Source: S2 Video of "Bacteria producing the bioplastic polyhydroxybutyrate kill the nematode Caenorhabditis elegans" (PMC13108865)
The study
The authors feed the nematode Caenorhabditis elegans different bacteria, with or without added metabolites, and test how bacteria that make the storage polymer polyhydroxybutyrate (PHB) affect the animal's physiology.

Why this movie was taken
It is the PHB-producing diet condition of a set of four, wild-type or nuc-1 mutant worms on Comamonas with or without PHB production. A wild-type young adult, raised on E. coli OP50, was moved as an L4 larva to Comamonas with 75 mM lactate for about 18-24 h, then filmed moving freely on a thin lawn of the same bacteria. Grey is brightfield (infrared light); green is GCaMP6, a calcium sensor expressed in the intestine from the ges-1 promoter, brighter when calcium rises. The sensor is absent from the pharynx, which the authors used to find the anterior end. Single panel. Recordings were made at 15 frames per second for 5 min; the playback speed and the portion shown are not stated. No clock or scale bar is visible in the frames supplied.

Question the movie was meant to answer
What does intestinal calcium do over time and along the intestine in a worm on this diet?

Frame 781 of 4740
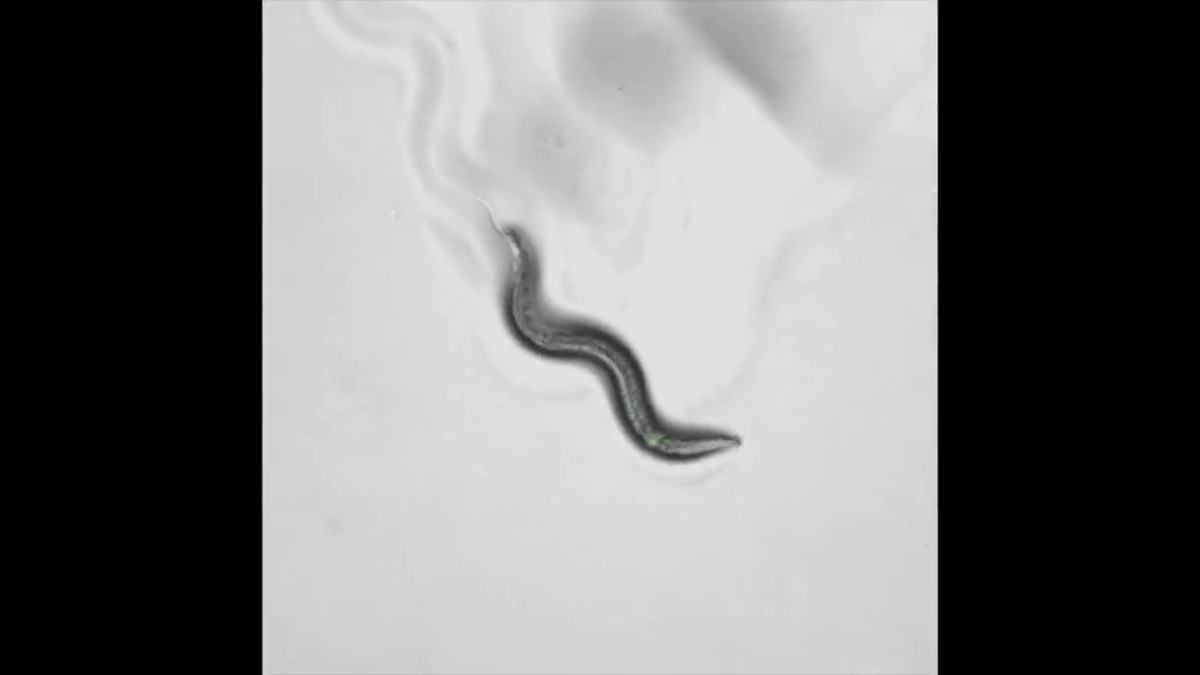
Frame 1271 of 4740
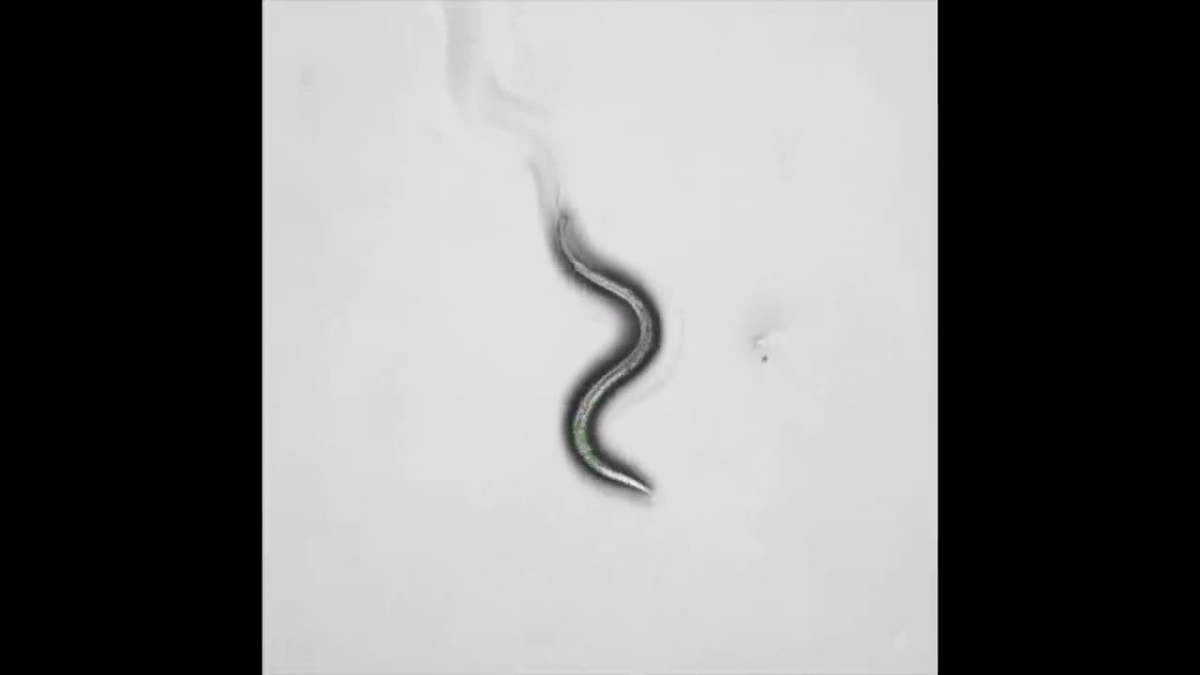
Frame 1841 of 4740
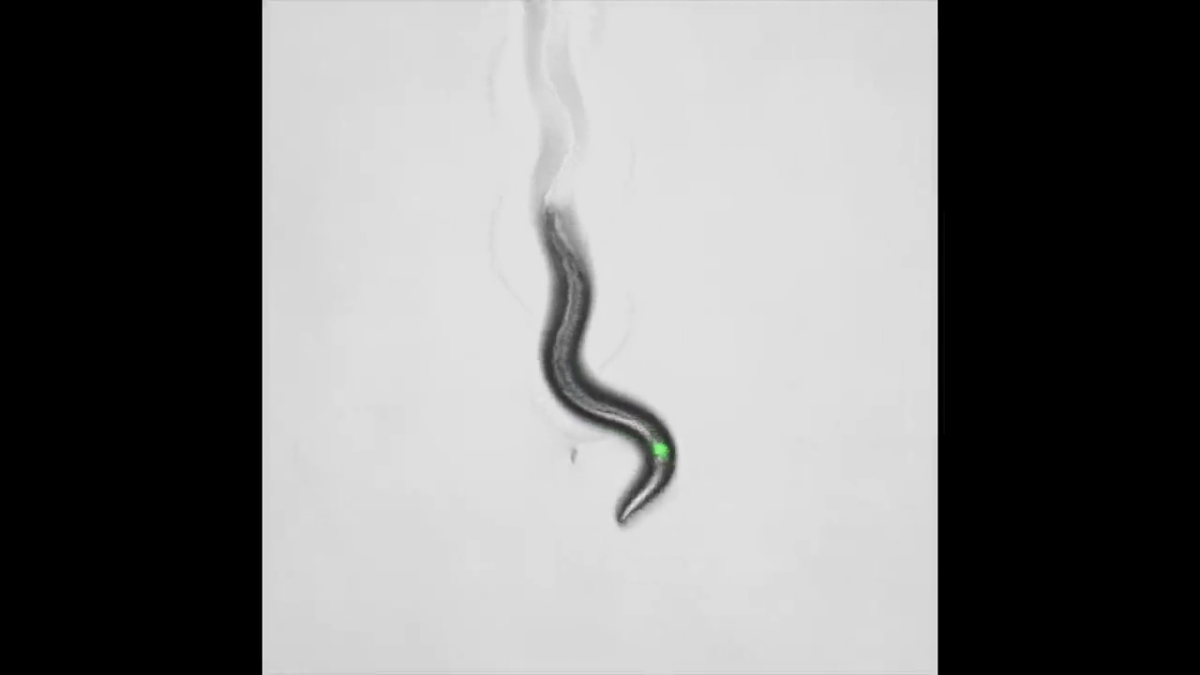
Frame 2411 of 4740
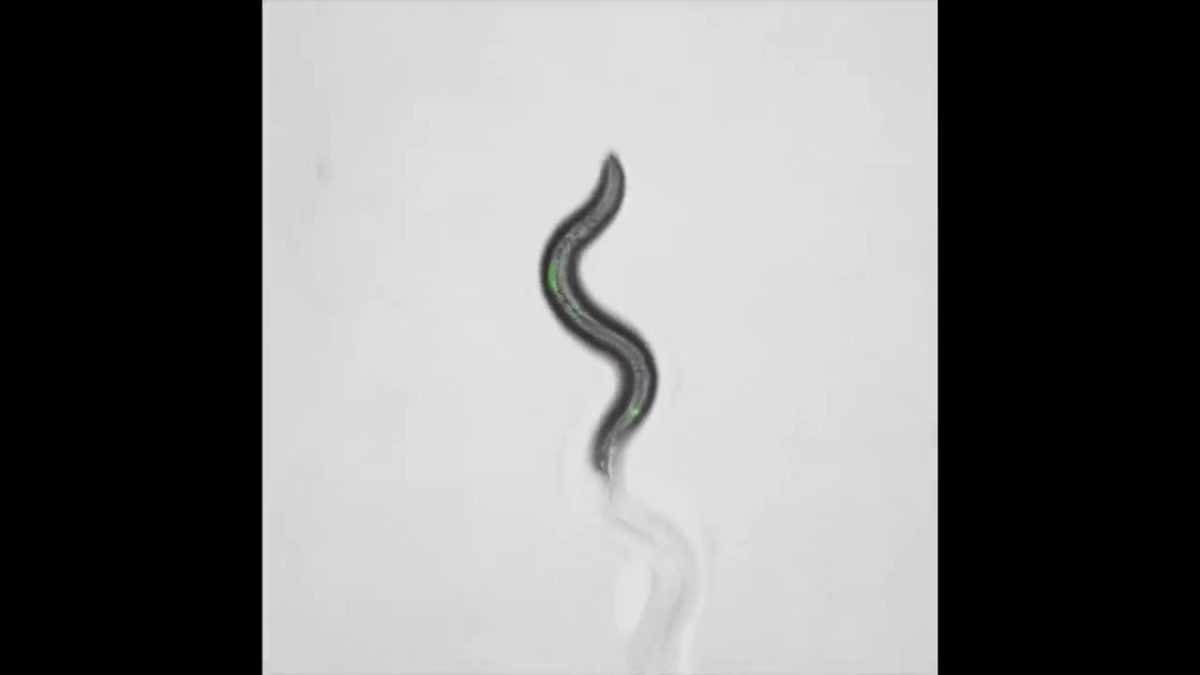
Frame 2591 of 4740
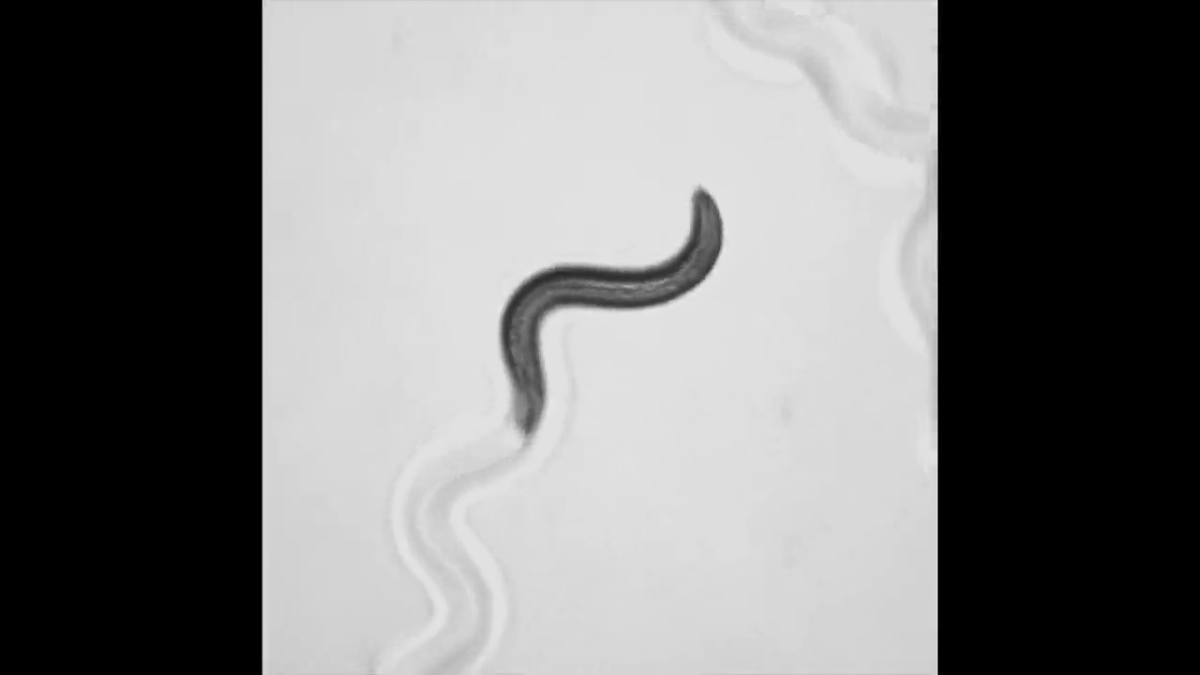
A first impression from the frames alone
The site leading the intestinal calcium transient moves from the anterior to the posterior within one worm in 5 minutes. Seen: in the first three full events (about 449-529, 1281-1337, 1841-1945) the foremost cells brighten clearly before the posterior. At 2665 posterior and anterior-mid cells rise within one sampled step and the foremost cells follow. In the last four events weak posterior signal comes first and the foremost cells join last. Established: waves in well-fed worms usually start posteriorly, so the early order is unusual, and a handover within one recording is not covered by the background. Inference: the two ends may be coupled excitable sites, with whichever is currently faster or closer to threshold leading. The near-simultaneous event would then be the crossing point. If transfer from standard food or the diet shifts IP3 signalling differently along the gut, pooled measures of wave direction would hide this.

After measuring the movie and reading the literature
Gut calcium order varies; no clean handover
In one worm eating polymer-making bacteria the front gut cells led the rear in three calcium waves and then stopped leading, but the rear did not take over cleanly and a worm on the control diet also changed order, in the opposite direction.

The intestine of a healthy worm fires a calcium wave about every 50 s, usually spreading from the rear (established). The claim was that in one worm on PHB-producing bacteria the leading site moved from front to rear over eight waves. The test it most needs, the same measurement in controls, came out against it as a diet effect. In the control-diet worm (S1) the front-versus-rear lag also drifts and changes sign within 5 min, the other way, from rear-led to front-led (rho +0.82, 7 waves). More animals on the same diet could not be tested.

Within the PHB-diet worm, straightened in each decoded frame, part is real. The foremost cells lead the posterior in 3 of 7 readable waves (1-3, by 0.5-2.1 s), follow in 3 (4, 5, 7) and tie in 1 (6); two of these lags are below the 0.53 s step. Wave 8 follows a coil and its sign depends on the analysis window, so it is not counted. Over waves 1-7 the trend is weak (p = 0.07), and it vanishes if wave 8's second value is used.

The rear does not take over cleanly. Anterior-mid cells reach half-rise before it in 6 of 8 waves, three by more than a step, with no trend. A tip-only measure puts the posterior first in 4 of 8. Some later posterior 'onset' is a standing patch, fading when wave 6 begins.

Front-first brightening is also ordinary: the foremost cells cross threshold first in 14 of 17 waves in S1, S3 and S4, against 3 of 8 here. What is unlike the controls is loss of that early glow after wave 3, and anterior-mid cells leading the posterior (6 of 8, against 1 of 12 in S1 and S3). This is one worm per condition.

The best reading is variable local glow on an irregular rhythm, with ectopic activity (inference, about 65%). Pacemaker migration is unlikely (about 10%). Cause, coupling and IP3 are untested.

The source paper plots what matches this worm in Fig 6C and S4B Fig, and reports medial, non-propagating initiation and irregular periods, absent on PHB-deficient bacteria. Mid-gut and rearward waves are known in egl-8 mutants (PMC4657007). Only the wave-by-wave order is left as new, a small addition. The useful test is full-rate, red-normalised lags in the authors' 24 lactate-fed animals and the phaC controls.

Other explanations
1. True pacemaker migration from front to rear (about 10%). For: foremost-posterior lag positive in waves 1-3, zero or negative in 4-7. Against: anterior-mid ties or leads the posterior in waves 4-7; wave 8 unusable; n = 1.
2. Chance order among waves (about 20%). For: 7 readable waves, pattern chosen after the fact, p = 0.07; S1 drifts the other way. Against: the three leading waves are consecutive.
3. Artefact of focus, rotation or display floor (about 5%). For: sharpness changes; display clipped at zero; 0.53 s sampling. Against: similar posterior peaks; order does not follow sharpness; the authors' own kymograph shows the same features.

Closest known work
PMC13108865 (opened, source): plots what matches this animal; ectopic medial initiation and irregular intervals reported. Note it calls both anterior and posterior cells 'typical' initiation sites, so an anterior lead is not unusual to the authors. Left as new: only the per-wave order within one worm.
PMC4657007 (opened): posterior origin is normal; egl-8 mutant waves are arrhythmic, can start mid-intestine or travel rearward. Same kind of disorder, genetic rather than dietary; no shift over time described in the passages read.
PMC9374441 (opened): wave starts posteriorly; flr-1 loss disrupts it.
PMC9120479 (opened): intestinal wave lacks well-defined spatial and temporal initiation points.
The inx-16 paper was not found in the open searches; known only through papers above.

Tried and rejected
Corrected from my first version: I had said no other movie shows a change of order; the like-for-like run shows S1 does, in the opposite direction. I had also counted 13 of 17 for early foremost glow; it is 14 of 17. Wave 8 is dropped from lag claims because its sign depends on the window. A check baseline-subtracted lags disagree for wave 6 (posterior tip) and wave 8, and are reported. Head-tail swaps after about frame 4360 were corrected by brightfield template. Focus as the cause was not supported. Tests needed but not possible here: full-rate frames (only every 8th decoded), red-channel normalisation, more animals on PHB and phaC diets, mutants.

